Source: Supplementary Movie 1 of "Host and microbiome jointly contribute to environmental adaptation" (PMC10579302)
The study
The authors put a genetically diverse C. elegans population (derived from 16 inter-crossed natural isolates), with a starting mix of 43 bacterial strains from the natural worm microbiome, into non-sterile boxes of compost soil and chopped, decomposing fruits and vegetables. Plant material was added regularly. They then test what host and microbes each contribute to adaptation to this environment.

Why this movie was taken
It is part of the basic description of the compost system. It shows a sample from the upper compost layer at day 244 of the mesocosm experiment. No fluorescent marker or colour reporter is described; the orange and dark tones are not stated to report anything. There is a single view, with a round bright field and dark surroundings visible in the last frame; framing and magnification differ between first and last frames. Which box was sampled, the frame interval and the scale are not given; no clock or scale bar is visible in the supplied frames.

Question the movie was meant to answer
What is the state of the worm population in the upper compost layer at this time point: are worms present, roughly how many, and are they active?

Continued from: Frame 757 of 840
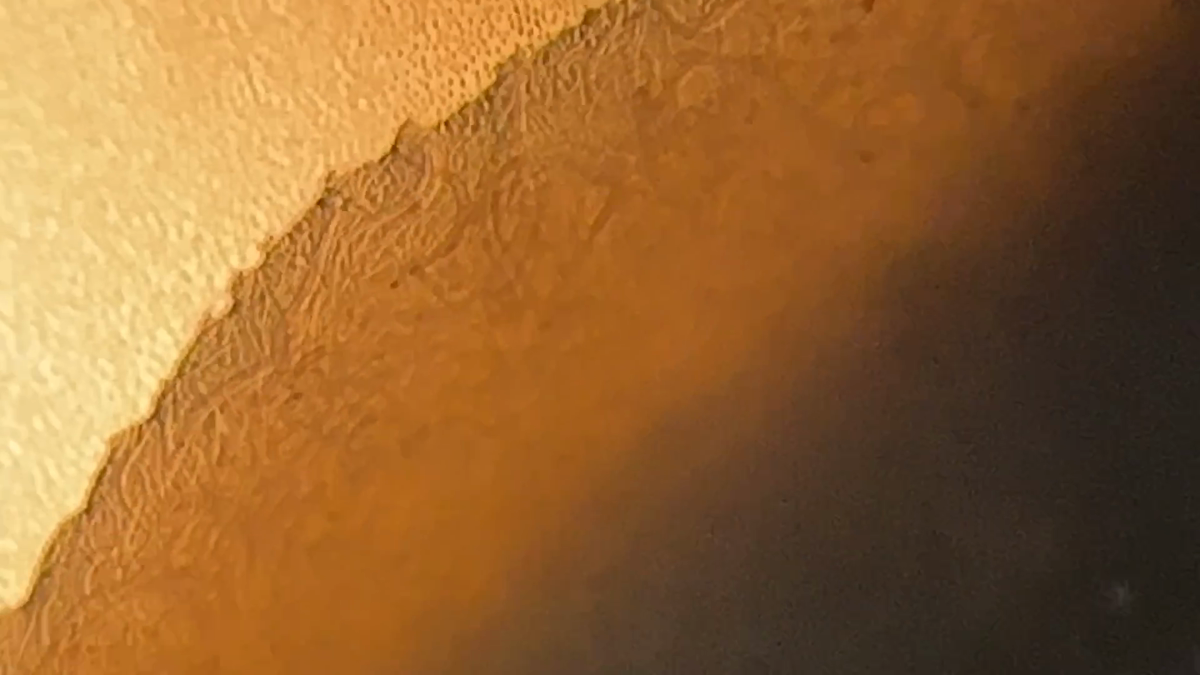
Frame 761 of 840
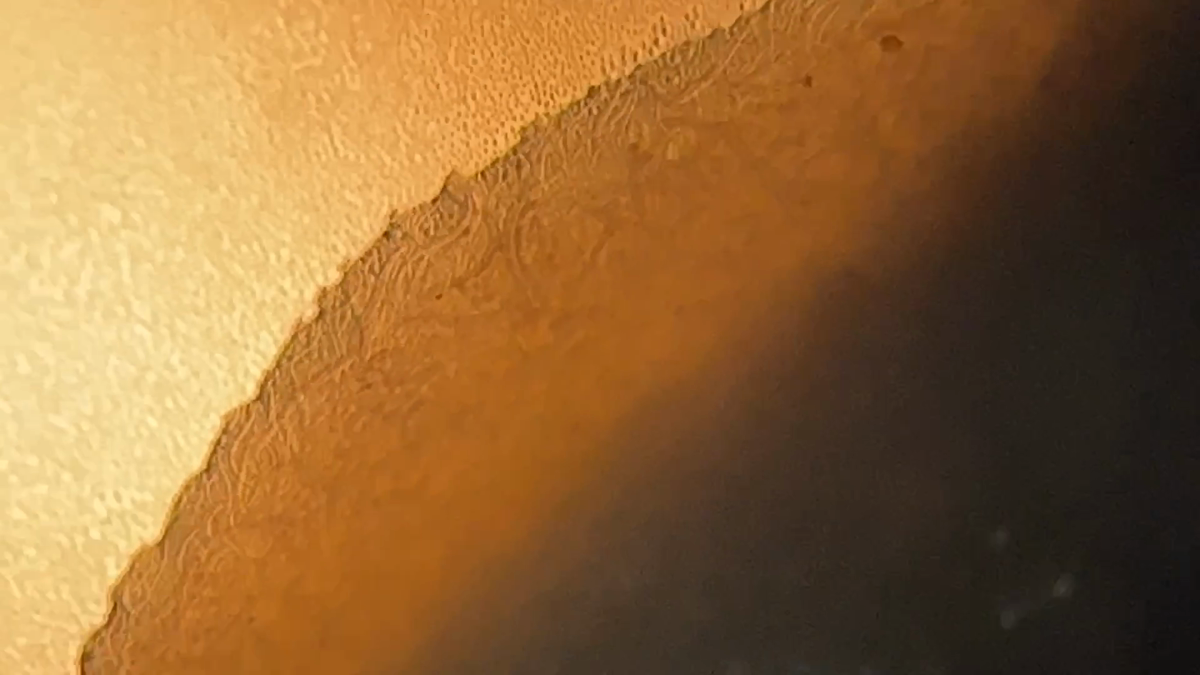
The worms keep moving through these four frames, so the churning does not pause as the view widens. The nested curves below the upper notches and the splayed strands lower down remain recognisable, but their outlines have shifted. Once the change of view is allowed for, roughly a third to two thirds of the local pattern still matches, while the droplets outside the edge match closely. That is about the pace seen when the view was still: half the arrangement is replaced in three to four frames, so partial persistence is what vigorous animals should show here, not fatigue.

The margin's movement and shrinkage by nearly a quarter come from the view shifting and zooming out; allowing for that, the small dark particle inward from the notches barely moves. The larger dark particle beyond the upper notches enters with the wider view and has not been carried there by the worms.

Slender bodies also line the newly exposed margin at both ends. The crowding therefore extends beyond the stretch followed so far, again making the earlier view an underestimate of the population, though overlap still prevents a count.

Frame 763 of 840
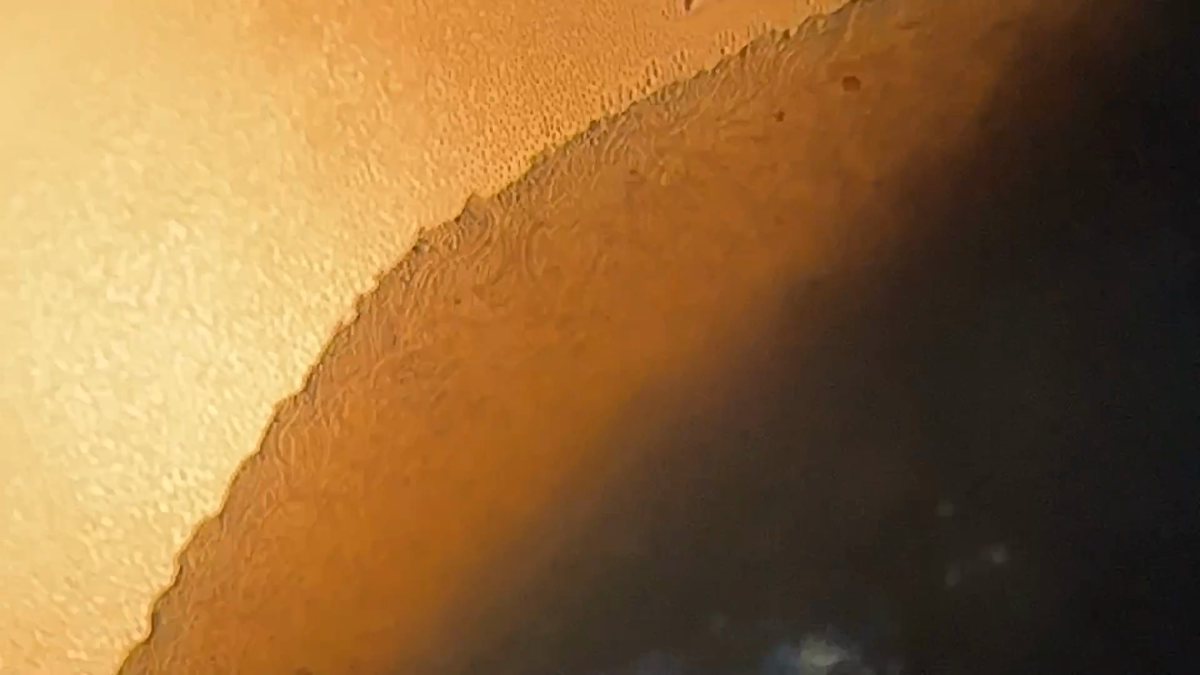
The worms go on shifting even over these two frames, although the broad packing is unchanged. The nested bodies beneath the upper notches and the long curved strands beside the lower margin can both be matched to their earlier positions, yet their outlines match less well than the droplets outside the edge do once the zoom is allowed for. Bending and sliding therefore probably continue. The inner arcs lower down are also fainter, which lost detail in the smaller image could explain as readily as movement.

The margin's shift comes from the view moving and zooming out by a little over a tenth. Once that is allowed for, three dark particles at different places in the film hold their positions relative to the notches. Any flow stirred by the worms is therefore too slow to show over two frames, in keeping with the slow drifts seen over longer intervals.

Slender bodies continue along the newly exposed margin at the upper end, so the crowding reaches farther still. The worms deeper in the film are now too poorly resolved to judge their numbers.

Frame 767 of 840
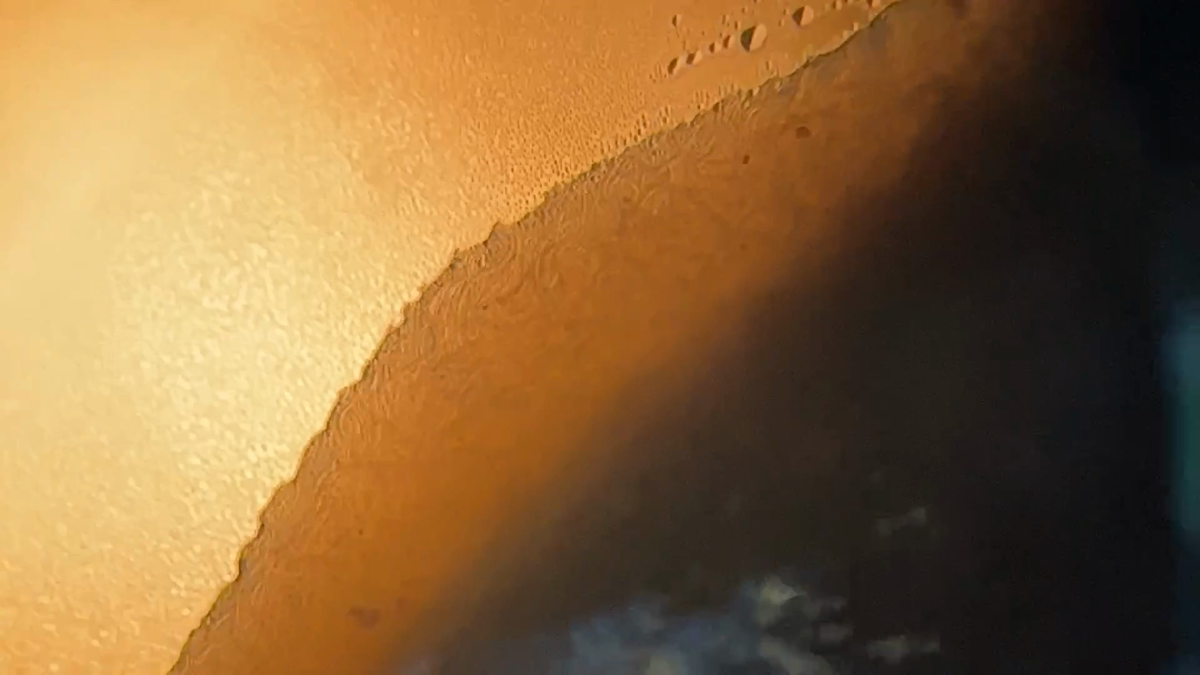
The worms keep rearranging over these four frames. The nested curves beneath the upper notches and the arcs lower down the margin remain recognisable, but only about half of the local pattern still matches once a zoom-out of about a fifth is allowed for, while the droplets outside stay in place. Bodies bending and sliding against a fixed background would do this, at about the pace seen before the view widened. The faint inner arcs I noted earlier are still there, so lost detail probably explains their dimming. The paired dark particles toward the upper end hold their places relative to the notches, so no flow is evident.

The wider view helps explain the worms' surroundings. Beyond the upper margin lie large, rounded beads with a smooth zone around them, next to the fine granules. This pattern fits condensation in which larger drops have absorbed smaller ones, strengthening the droplet reading. The worms therefore probably occupy a continuous wet film on a moist, clear surface, and its edge may confine them because leaving it means breaking surface tension. Whether they climbed there or were placed there with the sample is not shown.

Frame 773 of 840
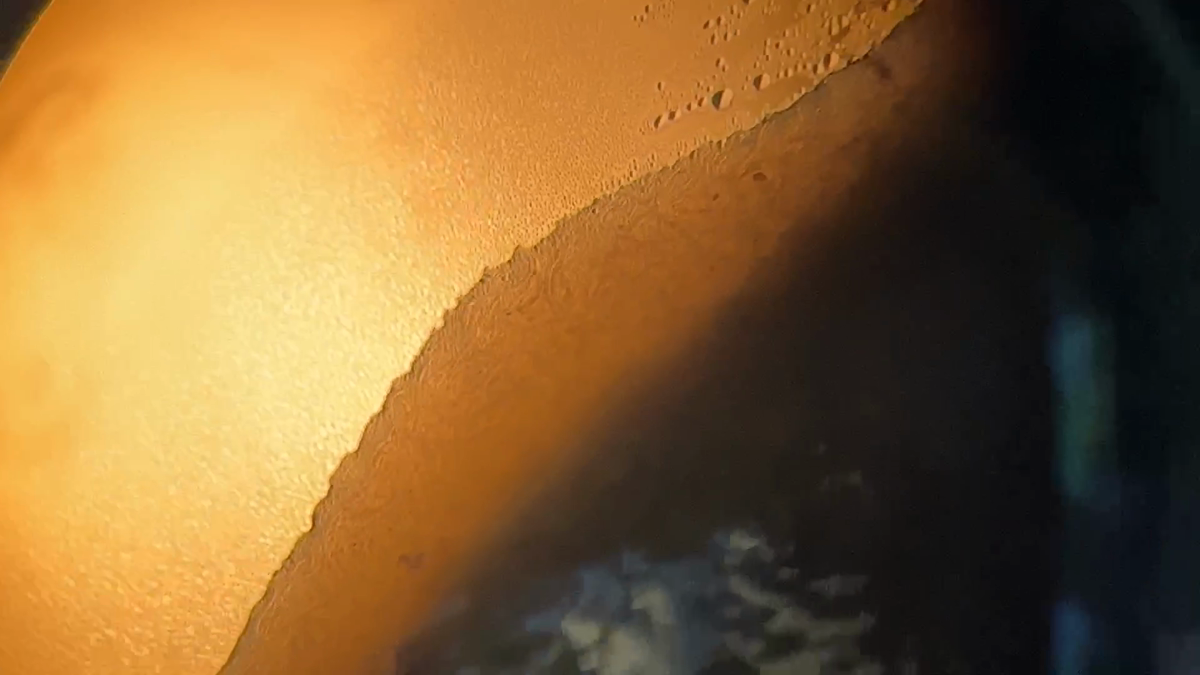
The worms remain active over these six frames, although individual bodies are harder to see. A zoom-out of about a fifth has left most of them as a fine, curved texture beside the margin, yet that texture has partly changed beneath the upper notches and changed most along the lower stretch, while the droplets outside keep their pattern. Lost detail adds to the fading of outlines, but it would blur worms and droplets alike, so local bending probably continues. With the scale change allowed for, the paired dark particles and the one lower down keep their places relative to the notches, so any flow the worms stir is again too slow to show.

Many more rounded beads of mixed sizes come into view beyond the upper margin, with no worm-like bodies resolvable among them. That fits a moist surface carrying separate condensation drops, with the worms kept to the continuous film, though single animals outside it could now be missed. The film's edge runs on at both ends, but whether the crowding extends equally far can no longer be judged.

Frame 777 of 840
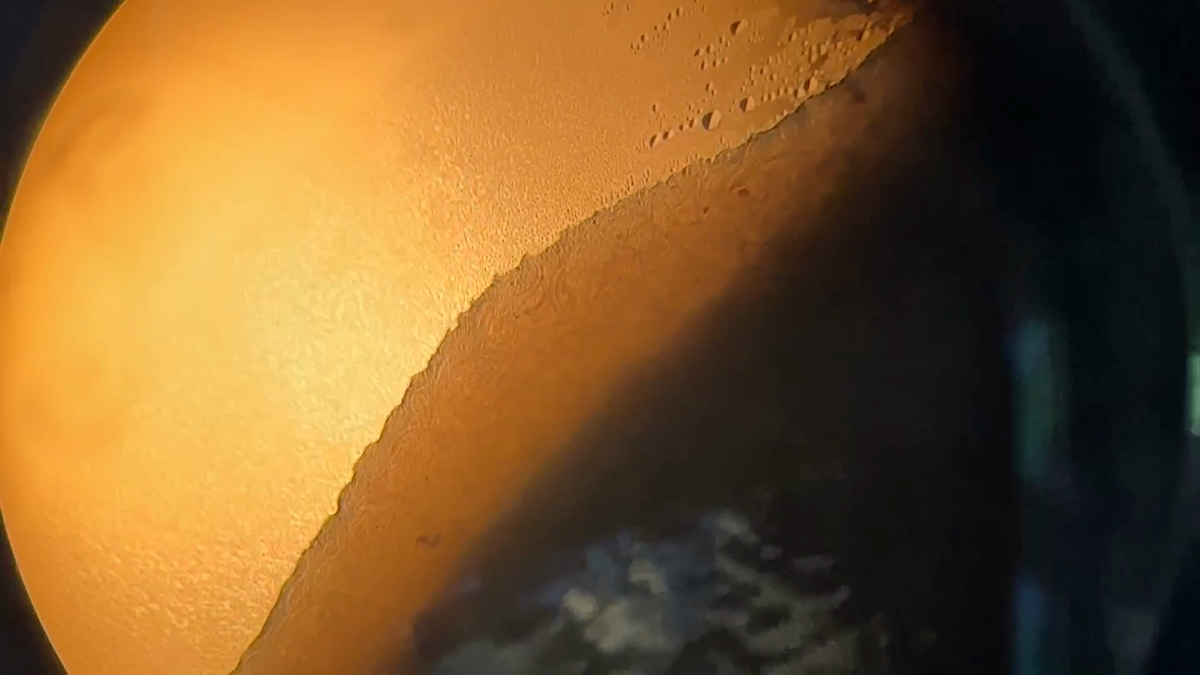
The worms keep shifting over these four frames, most clearly along the lower stretch, where much of the local pattern no longer matches after a zoom-out of about a tenth is allowed for. Beneath the upper notches more of it persists. The droplets outside hold steadier than any of the worm stretches, so the difference is not only lost detail. Fine curved outlines still line the film in both places, some clearer than before, which supports lost detail, rather than worms leaving or stilling, as the main reason they faded earlier. The paired dark particles and the lower one keep their places relative to the notches once the scale change is allowed for, so no flow is evident.

The droplet beads outside the film also hold their arrangement, as condensation should. The rounded boundary now coming into view is probably the edge of the optical field, and deep shadow hides much of the film's interior. Neither marks where the population ends, so its full extent and number remain unknown.

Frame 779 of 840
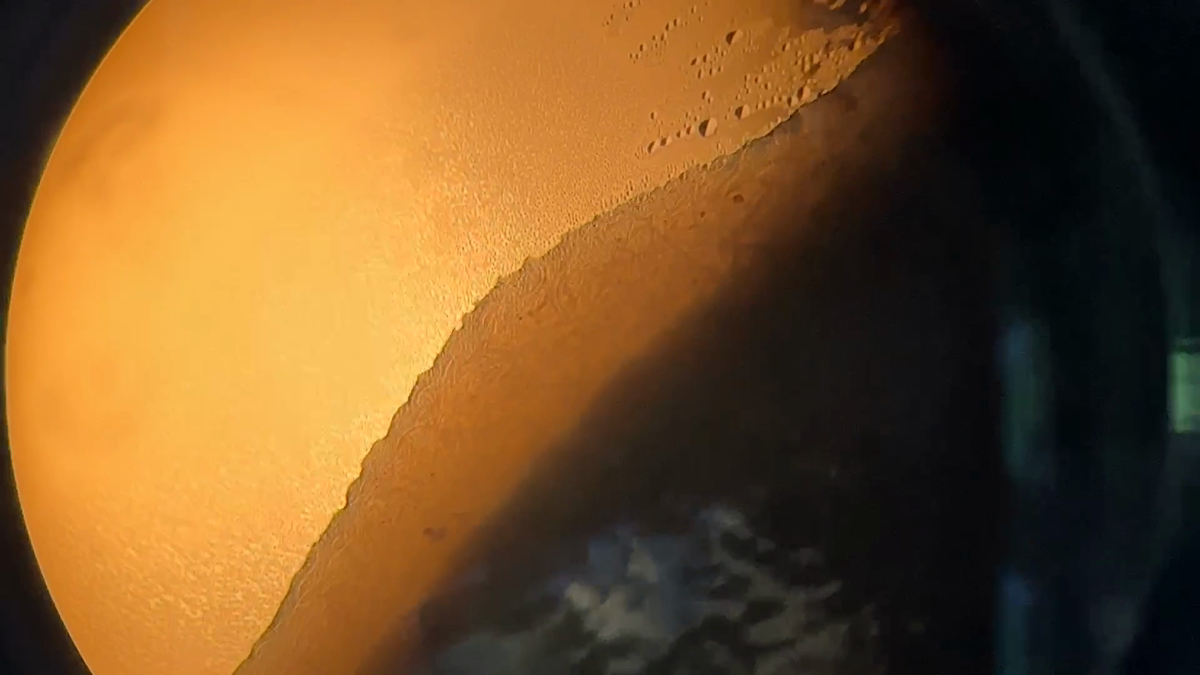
The worms hold most of their packing over these two frames, as expected for so short an interval. Nested curved bodies still lie just inside the film's edge beneath the upper notches, and fine curved outlines persist lower down, where they match the earlier frame less well than the droplets do. That is in keeping with continued slight bending, but it is weak evidence because the image is also losing detail. Once a zoom-out of a few percent is allowed for, the dark particles keep their places relative to the notches, so no flow stirred by the worms is evident.

Beyond the edge, much of the fine granular texture fades almost at once across a broad area, while the larger beads stay put. Neither drying droplets nor departing animals would plausibly do that so fast and so widely, so this is lost image detail. Some grains there look elongated at this scale, but their fixed positions in earlier, sharper views still favour condensation over small worms. The film's shaded interior remains unreadable, so the population's size is no better constrained.

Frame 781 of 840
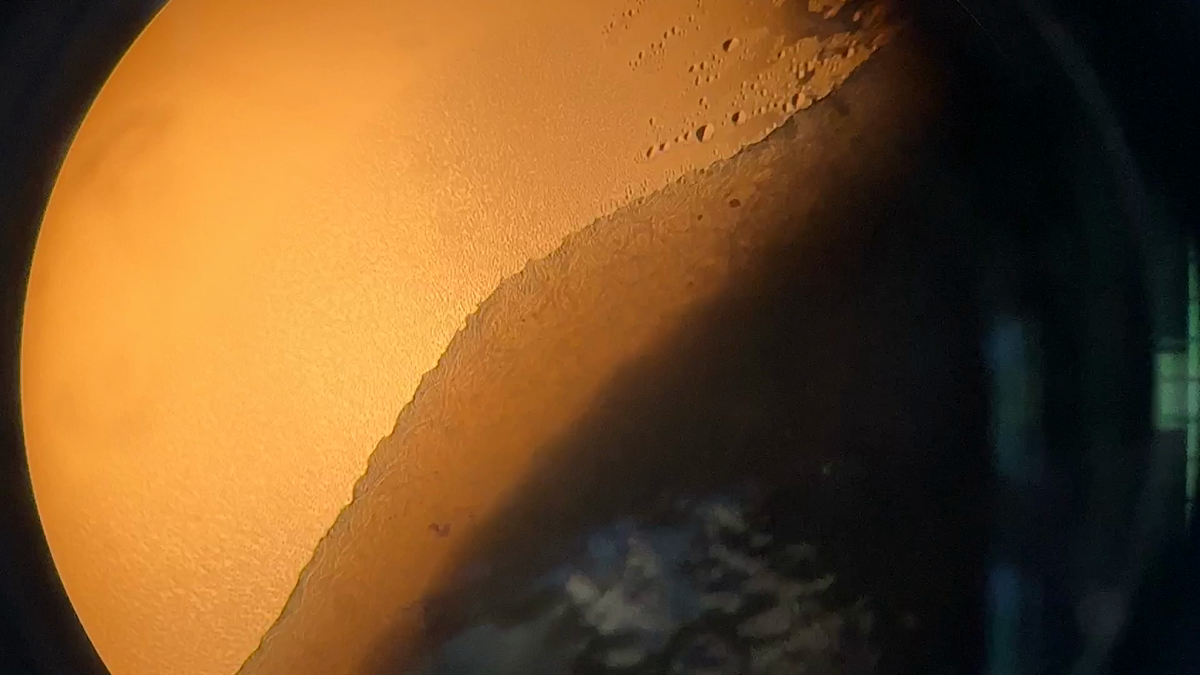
The worms keep their packing over these two frames, so there is no new evidence about their activity, but their distribution is easier to read. Fine curved outlines are sharper again along the film, from beneath the upper notches down to the lower end of the visible margin. This partly resolves my earlier doubt about how far the crowding extends: it probably follows most of this edge, although outlines near the upper end are too indistinct to be sure.

The granular texture beyond the edge returns almost at once, confirming that its fading was lost image detail rather than drying or departing animals. The larger beads keep their arrangement, consistent with condensation. Once a slight zoom-out and shift are allowed for, the dark particles stay put relative to the notches, so no worm-stirred flow shows. The shaded interior still prevents a population estimate.

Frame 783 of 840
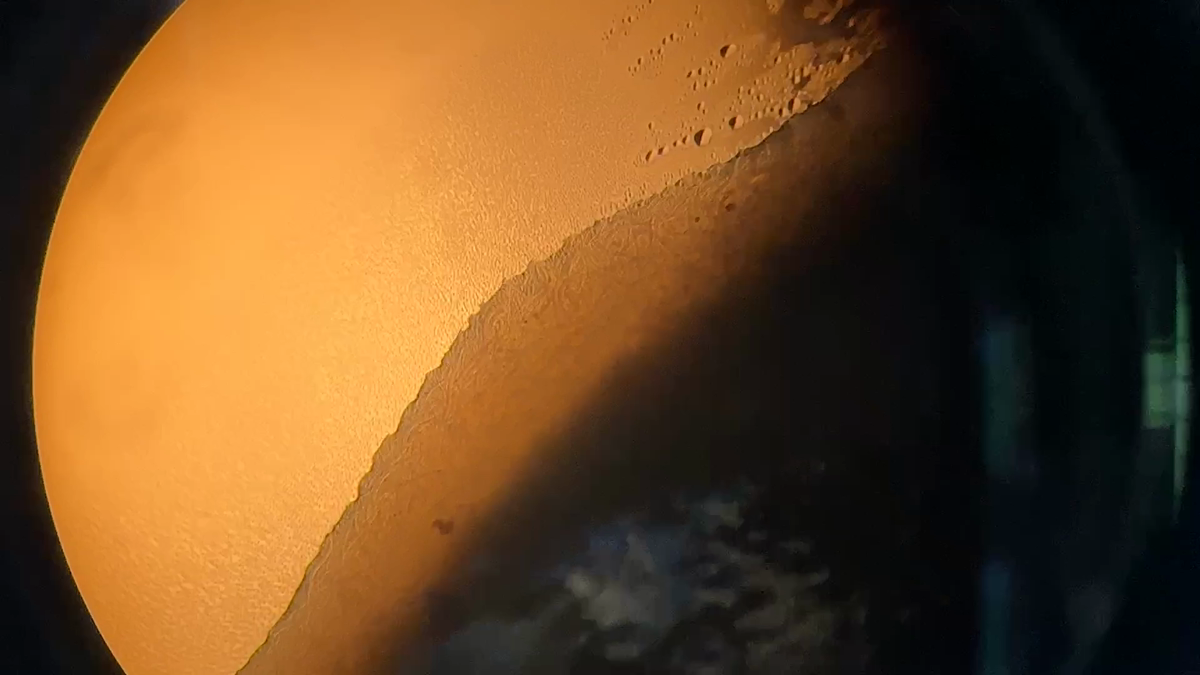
The worms keep most of their packing over these two frames, but their outlines have shifted slightly, most along the lower stretch and near the mid-margin, while the droplets outside stay almost perfectly matched. That small difference is what two frames of continued bending and sliding should leave. Fine curved bodies still line the film's edge, with nested outlines beneath the upper notches and slender strands toward the lower end. This supports crowding along most of the visible margin, although the upper end remains too indistinct to confirm.

Once a slight zoom-out is allowed for, the dark particles near the upper end and the one lower down hold their places relative to the notches, so no worm-stirred flow is evident. The larger beads outside also keep their arrangement, as condensation should. Part of the finer granular texture softens while the film's edge stays fixed, which is better explained by lost image detail than by drying or animals moving away. The shaded interior still hides any worms there.

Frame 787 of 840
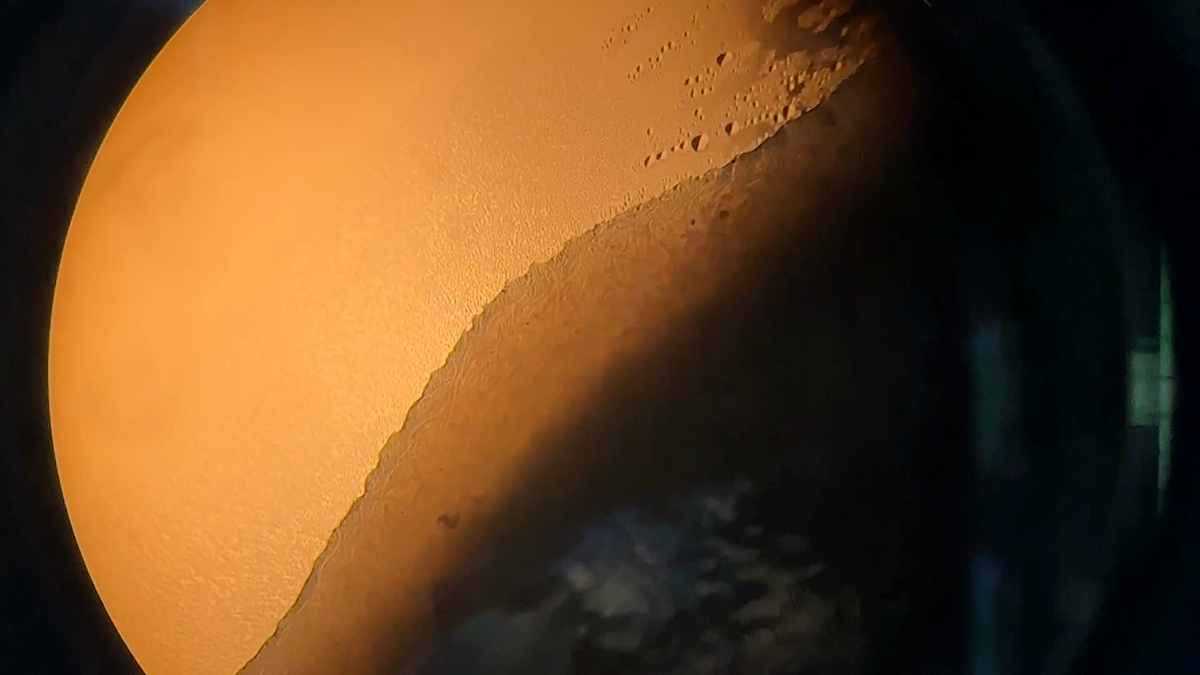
The worms visibly turn over within these four frames. Slender, wavy bodies still run just inside the lower stretch of the film's edge, and curved outlines remain beneath the upper notches, but only about half of the local pattern matches the earlier frame after the change of view is allowed for. The droplets outside match closely under the same treatment, so lost detail in the shrinking image cannot account for the difference. The animals are therefore still bending and sliding at about the pace seen in the closer views.

The film's edge and the beads outside draw together in proportion, as a zoom-out of about three percent would produce, and the rounded field boundary shrinks with them. Against that fixed frame, the larger of the paired dark particles near the upper end shifts by about half its own width, away from the margin and slightly toward the lower end, while its smaller companion and the lower particle stay put. Such separate movement fits local pushing rather than a current. Worms in the shaded interior still cannot be seen, leaving the population's size unresolved.

